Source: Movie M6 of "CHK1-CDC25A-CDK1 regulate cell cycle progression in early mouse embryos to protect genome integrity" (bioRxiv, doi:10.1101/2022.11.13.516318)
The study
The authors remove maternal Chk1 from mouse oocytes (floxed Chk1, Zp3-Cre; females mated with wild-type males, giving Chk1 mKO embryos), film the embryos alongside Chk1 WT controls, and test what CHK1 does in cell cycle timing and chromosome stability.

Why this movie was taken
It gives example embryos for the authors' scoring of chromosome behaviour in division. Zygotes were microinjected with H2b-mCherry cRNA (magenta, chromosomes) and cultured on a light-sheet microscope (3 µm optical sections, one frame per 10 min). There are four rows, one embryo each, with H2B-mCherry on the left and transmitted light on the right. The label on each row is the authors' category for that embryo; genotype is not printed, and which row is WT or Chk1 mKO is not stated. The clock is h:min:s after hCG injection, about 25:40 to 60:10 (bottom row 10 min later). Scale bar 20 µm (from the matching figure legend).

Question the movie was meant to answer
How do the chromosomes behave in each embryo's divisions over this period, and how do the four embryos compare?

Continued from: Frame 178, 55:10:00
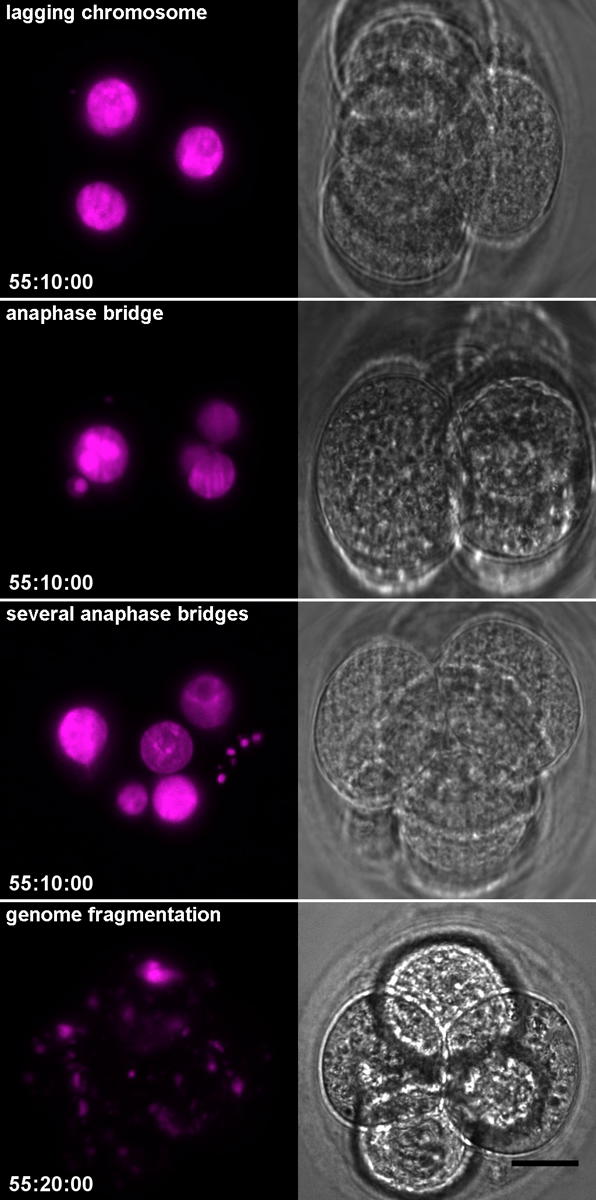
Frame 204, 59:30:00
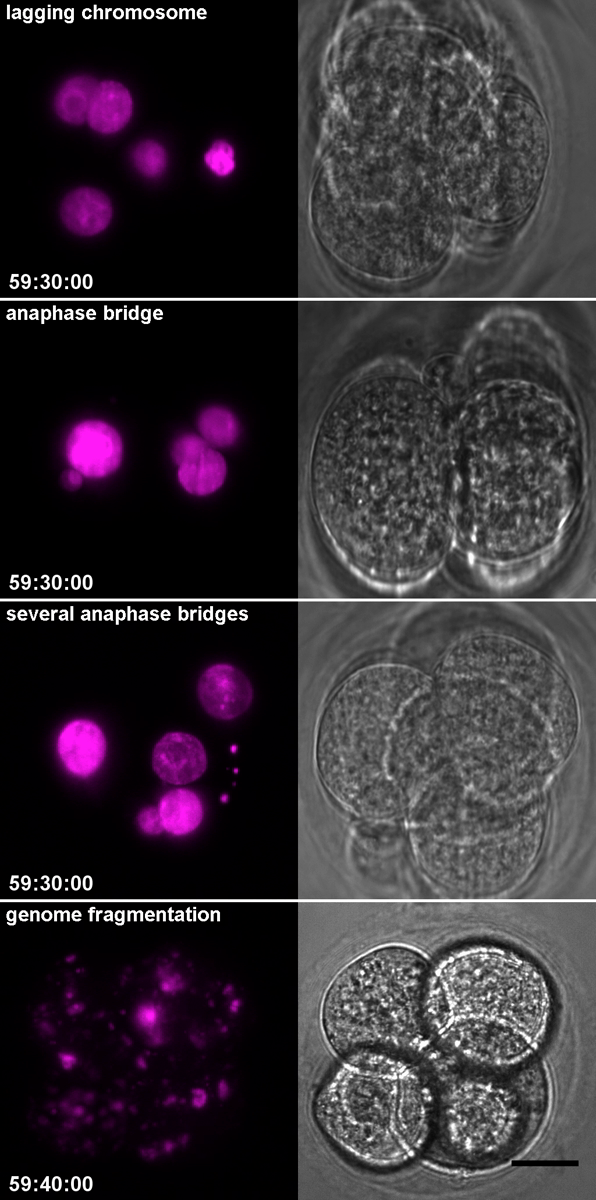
The "lagging chromosome" embryo begins its third round of mitosis in one blastomere, about 22 hours after its early second division. That nucleus is smooth at 58:30, resolves into condensed chromosomes at 58:40–58:50, gathers them by 59:00, and by 59:20 has two compact sets nearly 30 µm apart, one dimmer and probably at another depth. The blastomere's narrowed outline fits cleavage. Going from condensation to separated sets in about 40 minutes, half the time this embryo's first blastomere needed in second mitosis, suggests a checkpoint satisfied quickly and sisters that part freely; no bridge or laggard is visible between them at this sampling. The upper nucleus now resolves into two, supporting complete overlap earlier. The long interphase suggests this cell's CDK1 brake could now hold, perhaps through embryonic CHK1 or damage-induced arrest.

In "genome fragmentation", scattered chromatin still forms no clear nuclei. Its brightest clump stretches by 57:30 and compacts again by 59:00, suggesting cytoskeletal forces still act on it, although passive deformation in dying cells is possible.

"Anaphase bridge" stays in interphase with its likely micronucleus. In "several anaphase bridges", the beads remain outside the nuclei, and the older micronucleus overlaps its neighbour, without evidence of fusion.

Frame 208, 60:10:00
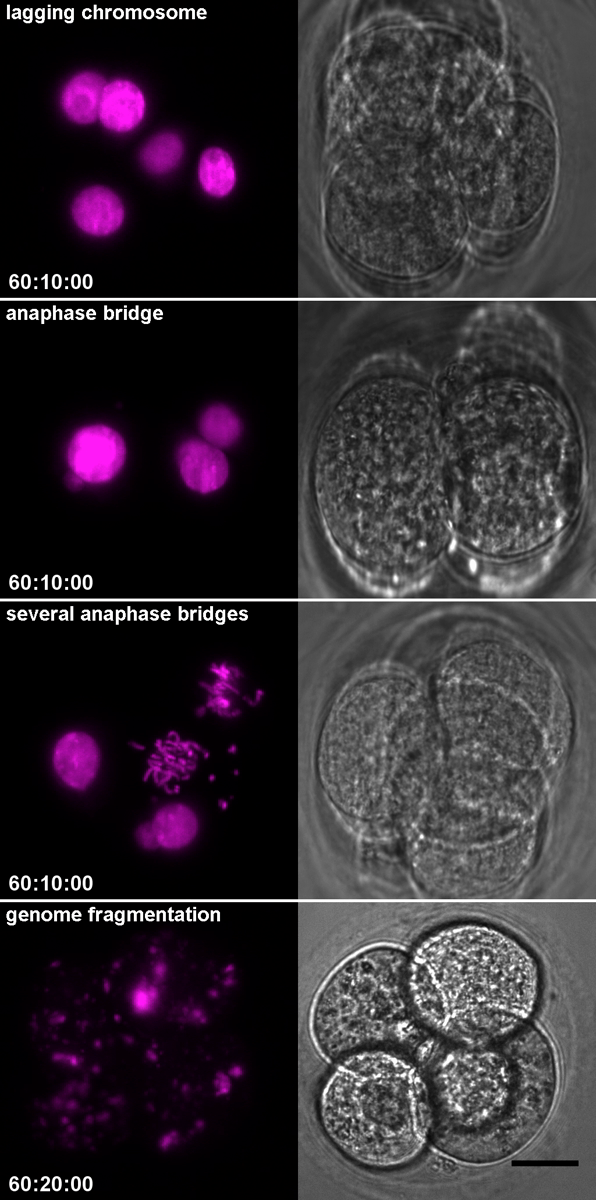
Both daughters of the late-dividing "several anaphase bridges" blastomere enter third mitosis almost together, about nine hours after their bridged anaphase. Their chromatin resolves into threads by 59:50, envelopes have broken down by 60:00, and distinct chromosome arms spread by 60:10. Mouse third cycles normally last around half a day, so this is only modestly early. Condensation works, but cannot show whether replication finished, and these cells were not durably arrested by their earlier DNA loss. The beads remain outside the main chromosome groups, while the older pair of nuclei and its micronucleus stay in interphase over 21 hours after division, perhaps delayed by damage.

In "lagging chromosome", the compact set swells into a smooth oval nucleus and its dimmer partner rounds up, confirming completed third-round segregation without a visible laggard. "Anaphase bridge" stays in interphase, with bodies hidden by overlap. "Genome fragmentation" still forms no clear nuclei.

The embryos therefore end very differently: one largely intact, two dividing or pausing with missegregated DNA, and one with its genome dispersed.

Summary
Each cell cycle depends on CDK1 staying low until replication finishes; CHK1 supports that brake. All four zygotes entered first mitosis between about 26:30 and 28:30 and anaphase between 28:20 and 30:00, with no defect visible at 10-minute sampling. At 30:40 every blastomere had one nucleus.

Each embryo then re-entered mitosis early, about 3.5–7 hours after first anaphase; a wild-type embryo filmed in the same study took almost 25 hours. "Genome fragmentation" led, near 33:30, its chromatin pulled into threads without resolving into chromosomes. "Anaphase bridge", "lagging chromosome" and one "several anaphase bridges" blastomere followed with condensed chromosomes. Some of these mitoses were slow: one "anaphase bridge" blastomere took nearly three hours to reach anaphase, against a usual 60–80 minutes [PMC5575289]. Bridges or stray DNA appeared between 36:30 and 38:50, and some left bodies outside nuclei. Unfinished replication is the probable cause; forcing CDK1 active during S phase fragments chromosomes in mouse fibroblasts [PMC6756125].

Later interphases ranged from about 8–11 hours to more than 20. By 60:10 "lagging chromosome" had completed one third-round division, "anaphase bridge" had probably completed one at 47:50–49:50, two "several anaphase bridges" cells had condensed again, and "genome fragmentation" had only scattered chromatin.

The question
The movie answers it partly. It clearly shows normal-looking first divisions, then defects of graded severity. "Lagging chromosome" leaves one small body (36:30) that stays beside a nucleus until about 39:00; a dim body next to that nucleus from 41:50 to about 57:00 is probably the same one, now a micronucleus. "Anaphase bridge" stretches and loses a link (36:40–37:10). "Several anaphase bridges" shows multiple strands in two blastomeres (38:30, 50:50) and leaves micronucleus-like bodies. "Genome fragmentation" disperses its DNA (34:10–37:40, then from about 45:10).

The shortest interphase accompanies the worst outcome, but timing does not rank the rest: "lagging chromosome" entered earlier than "several anaphase bridges" yet was milder. All four resemble the study's early-dividing Chk1 mKO embryo rather than its wild-type control. Their own genotypes are unstated, so this movie alone cannot attribute the defects to CHK1 loss.

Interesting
1. Sister blastomeres of "several anaphase bridges" entered second mitosis about 13 hours apart, yet both formed bridges. A late-dividing Chk1 mKO embryo in the same study also entered after about 21–22 hours and left small bodies. Longer interphase may not guarantee replication, or damage may have been inherited. The timing is clear, the cause uncertain. Test: image PCNA and a CDK1 sensor, then stain for EdU incorporated in mitosis, FANCD2 and PICH.

2. Many cells that divided early then stayed in interphase for 18 hours or more. CHK1 made from the embryo's own genome, including the wild-type paternal allele, could restore the brake; p53-dependent arrest or failing health could also explain it. The delay is clear, the mechanism a guess. Test: measure allele-specific Chk1 expression, add a CHK1 inhibitor after 40 h, and deplete p53.

3. One "anaphase bridge" blastomere drew its connected chromosome groups back into one nucleus (37:30–38:20), without an evident furrow. That nucleus later measured about 17–18 µm against 13–14 µm in an in-focus neighbour, roughly twice the volume. This probably doubled its genome, with moderate confidence, because a larger cell can also fill a larger nucleus. Test: count kinetochores and centromeres, label membranes, and image faster to establish whether anaphase occurred.

